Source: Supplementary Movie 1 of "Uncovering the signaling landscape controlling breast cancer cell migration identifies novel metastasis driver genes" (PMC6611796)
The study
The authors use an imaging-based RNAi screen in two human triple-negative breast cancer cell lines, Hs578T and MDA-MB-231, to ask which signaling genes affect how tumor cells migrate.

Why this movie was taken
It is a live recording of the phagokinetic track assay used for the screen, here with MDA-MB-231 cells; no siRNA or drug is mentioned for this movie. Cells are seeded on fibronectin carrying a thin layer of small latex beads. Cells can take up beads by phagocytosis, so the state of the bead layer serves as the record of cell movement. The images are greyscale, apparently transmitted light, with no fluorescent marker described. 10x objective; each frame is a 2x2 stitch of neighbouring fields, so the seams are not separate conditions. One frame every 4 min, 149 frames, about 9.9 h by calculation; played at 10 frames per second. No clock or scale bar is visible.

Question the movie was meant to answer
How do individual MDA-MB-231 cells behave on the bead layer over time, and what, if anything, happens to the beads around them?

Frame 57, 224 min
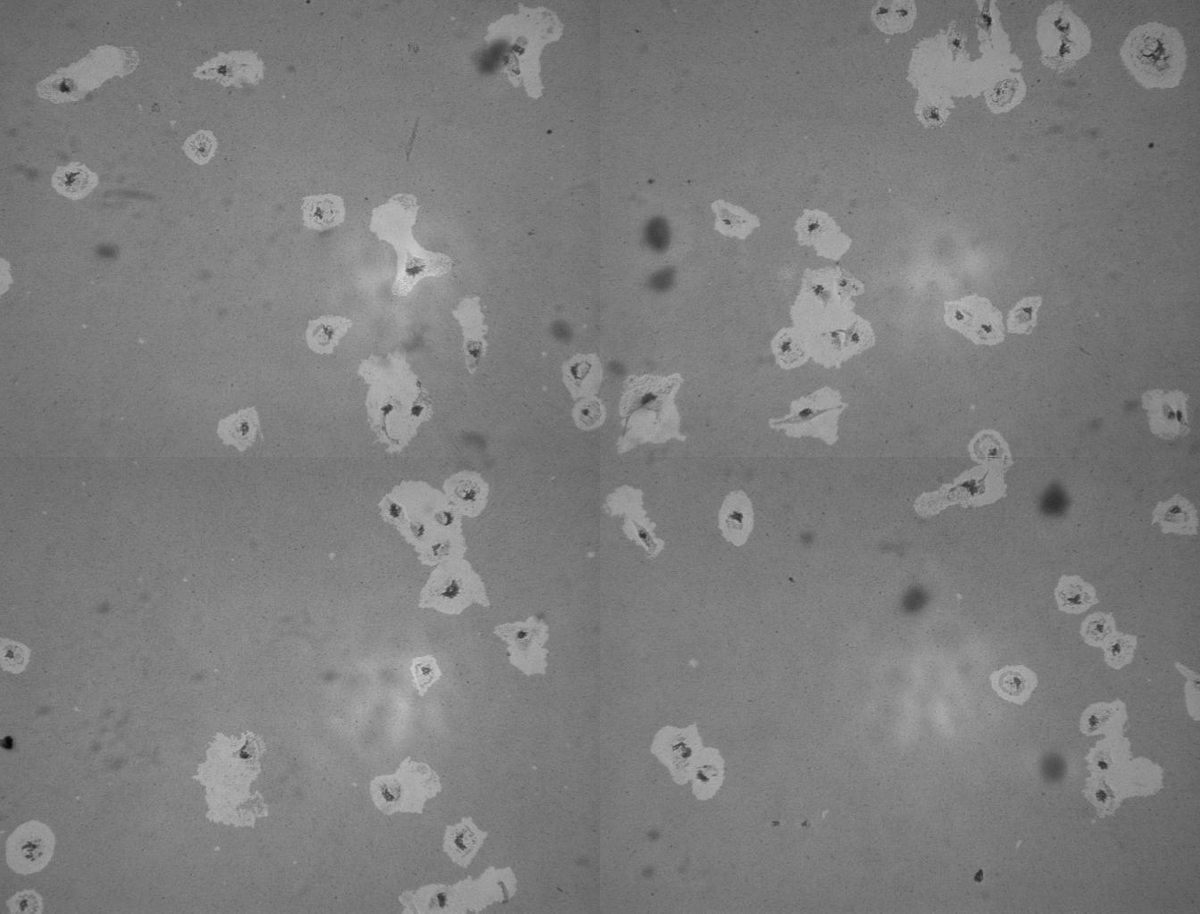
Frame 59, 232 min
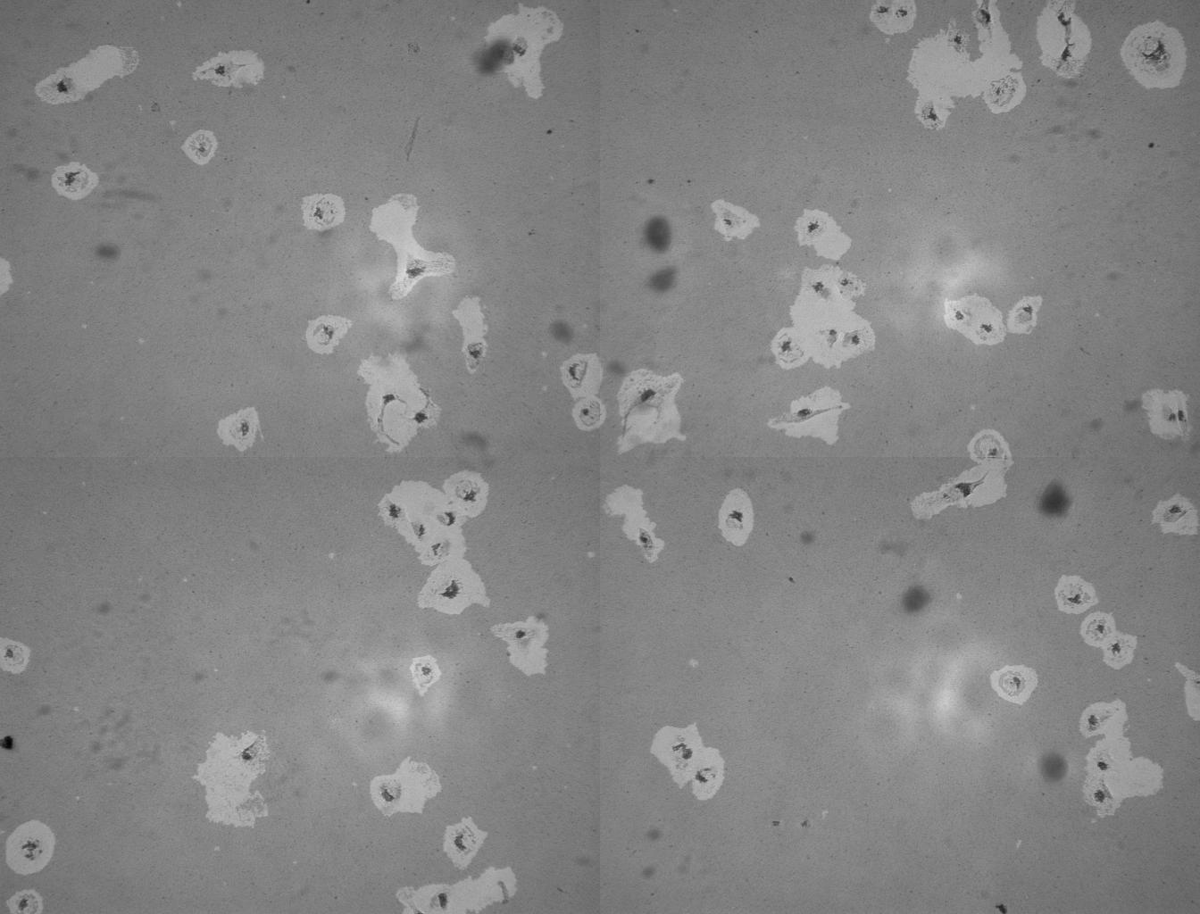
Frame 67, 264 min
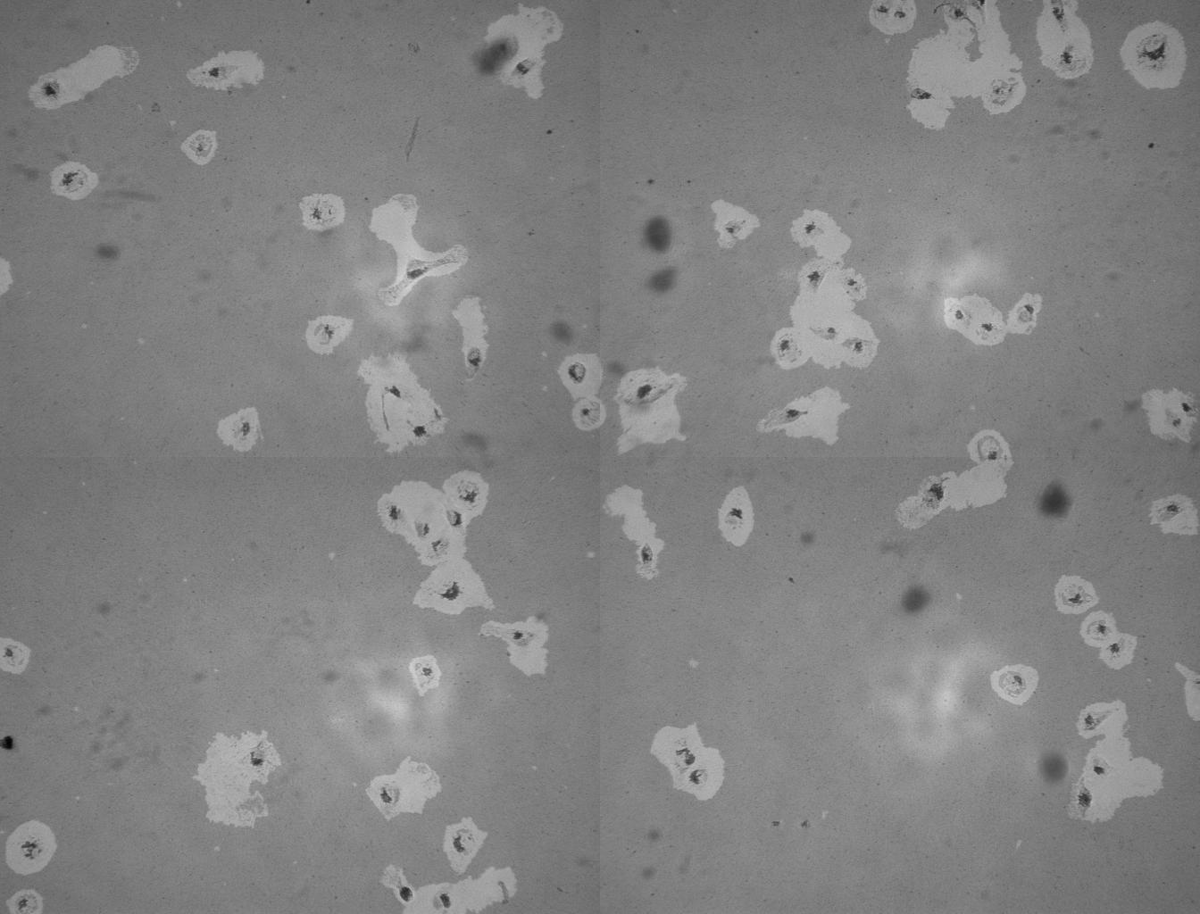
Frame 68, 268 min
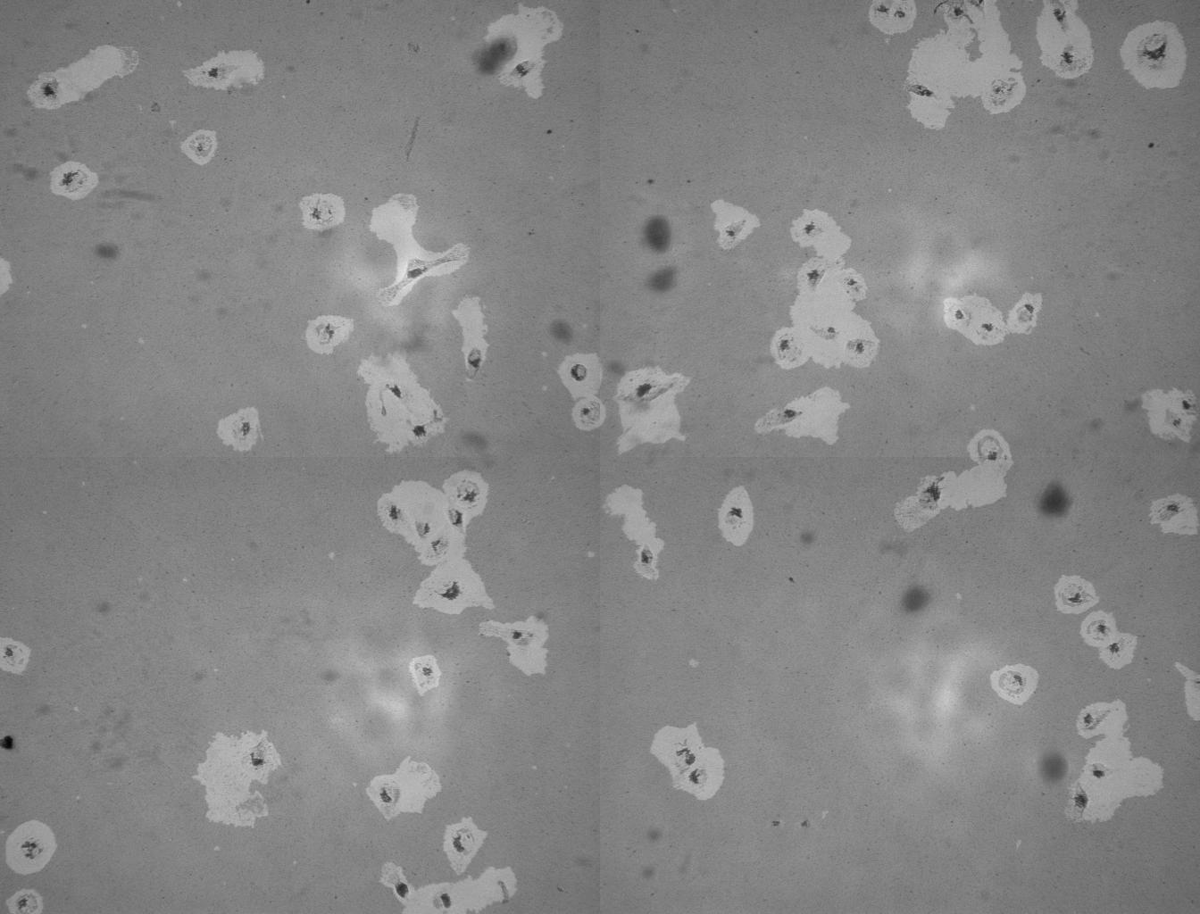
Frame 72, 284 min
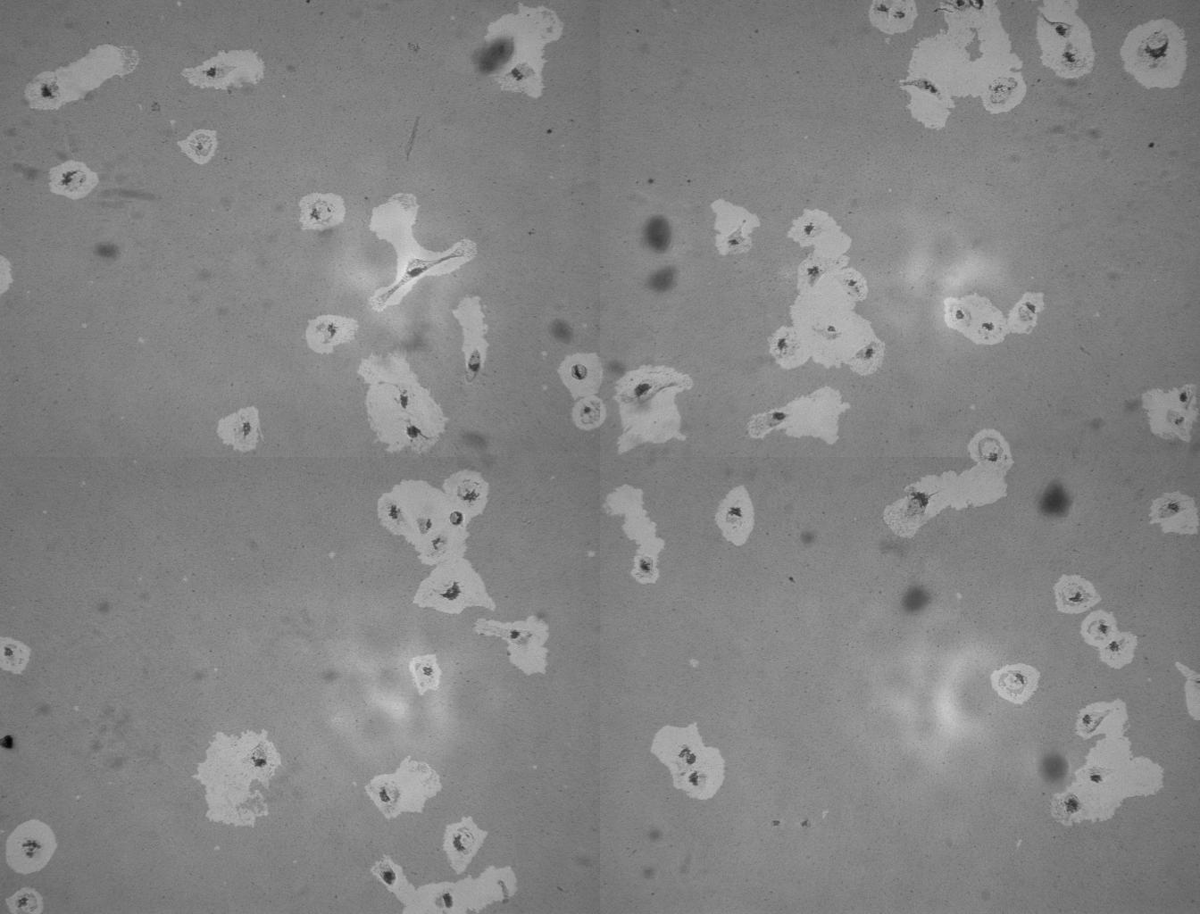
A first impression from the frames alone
One cell is drawn into a very long, straight rod with two opposed tips and little net travel. Seen: from about 224 min two opposite prongs lengthen along one line, while the dark body stays between them; by the end it is far longer and straighter than any other cell. Inference: two stable fronts in a tug-of-war, weak rear contraction, or guidance by an unseen scratch or fibre. Its clearing would score as migration although the body hardly moves.

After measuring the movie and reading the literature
Anchored cell stretches beside a faint surface line
One breast cancer cell stops moving and is drawn out about fourfold between two opposite ends, but its longer arm grows beside a faint line that was already in the picture, so the surface rather than the cell may have set the direction.

What cannot be decided comes first: this is one cell among roughly 42 cell-bearing patches, one line, no second MDA-MB-231 bead movie, and no label or force measurement. Cause is untested.

The odd cell itself is real. It starts as an ordinary spread cell, clears a patch and moves 54 px. Around frames 48-57 its front splits into two fans forming a V. The body then stops: 2.6 px net in 368 min, with field drift below 1 px. The arms swing into line and thin, and length grows from about 60 to about 257 px. A V straightening to a chord suggests tension; that is inference.

Two corrections matter. First, two opposed fans exist only until about frame 80. The left one then meets a neighbour and vanishes; later a thin left process extends through ground already cleared. Only the right end keeps a fan, slowing steadily.

Second, the first reader's own refuter is partly met. Averaging frames 2-20, before any arm existed, shows a faint, slightly curved line along the future right arm and beyond its final tip, present in both halves of the early frames at z about -5 and weaker at the same place in the other tiles. It lies inside the arm's cleared band at 16 of 16 positions, and about 1% of directions from that body would run as close.

The fit is imperfect, and several measurements go against guidance. The arm's midline is on one side of the line at all 16 positions; the process is straight while the line bends; the left arm is 18-20 px away; and the line's left continuation failed its template test. A cell near another faint arc does not clearly follow it. The line could be on the plate's underside.

My reading is mixed: a split front produced an anchored, stretched cell, and a surface feature probably biased one arm. A purely intrinsic tug-of-war is no longer the default; weak rear contraction is untested.

No equivalent appeared in three other movies on the frames sampled, nor in Figs. 1 and 2, the supplementary workflow or the text searched. The scoring worry is largely met for this cell because multi-cell tracks were excluded. The nearest paper opened shows two-ended protrusion in the same cell line on printed fibronectin lanes, where cells shuttle instead of stretching. The practical lesson is modest: average the early frames for a surface line before explaining a straight cell.

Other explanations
1. Contact guidance or adhesion to a scratch/fibre as main cause: about 25%. For: pre-existing line under and ahead of the right arm. Against: V-shaped start, left arm 18-20 px away, arm always to one side, straight process versus curved line.
2. Purely intrinsic two-front stall with chance alignment: about 15%. For: front splits, arms straighten, line may be on the plate underside. Against: about 1% of directions align as well (post hoc, one cell).
3. Two overlapping or incompletely divided cells: about 4%. Against: continuous history from one spread cell, one pale body, no rounding in the frames viewed. No nuclear or membrane label, so not excluded.
4. Drift or imaging artefact: about 1%.
The left end after frame 82 may be passive, or held by the neighbour; unresolved. Weak myosin contraction is untested.

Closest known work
PMC7153896 (opened at passages), nearest: MDA-MB-231 on 20 um-wide fibronectin lanes; protrusions explore and are reinforced at both ends, and cells run, rest and reverse. Same: cell line, fibronectin, two-ended competition on one axis. Different: a printed lane, and cells shuttle. Left as new: one cell on an unpatterned bead layer that stays anchored and lengthens about fourfold, possibly on an accidental line.
PMC7407199 (opened at passages): Nckap1-null fibroblasts extend one or more long pseudopods, straighten, and need one to dominate for effective migration. Different: knockout without lamellipodia.
Abstract only: PMC2195451 (bead-track method), PMC3504005 (surface edges guide and elongate epithelial sheets), PMC4886529 (run and rest states in ring lanes).

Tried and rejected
- Fixed-window ridge search: too noisy, minima landed on debris.
- Minimum-cost line trace: halves agreed only right of about s=175; the template was then built from the better half plus eye, so its left part is not claimed.
- Second faint arc in the upper-right tile as a guidance control: a nearby cell's track does not clearly follow it, by eye only; this speaks mildly against lines guiding cells in general.
- Random placement of the arm around the line gave 0.34% as close; not used as main evidence because it ignores how the case was selected.
- 'Its clearing would score as migration': probably not for this cell, since its clearing merges with the neighbour's by about frame 84, before the 7 h endpoint, and multi-cell tracks were excluded. An isolated case could still score; none was seen.
- A check returned nothing and a check failed; both replaced by a check.

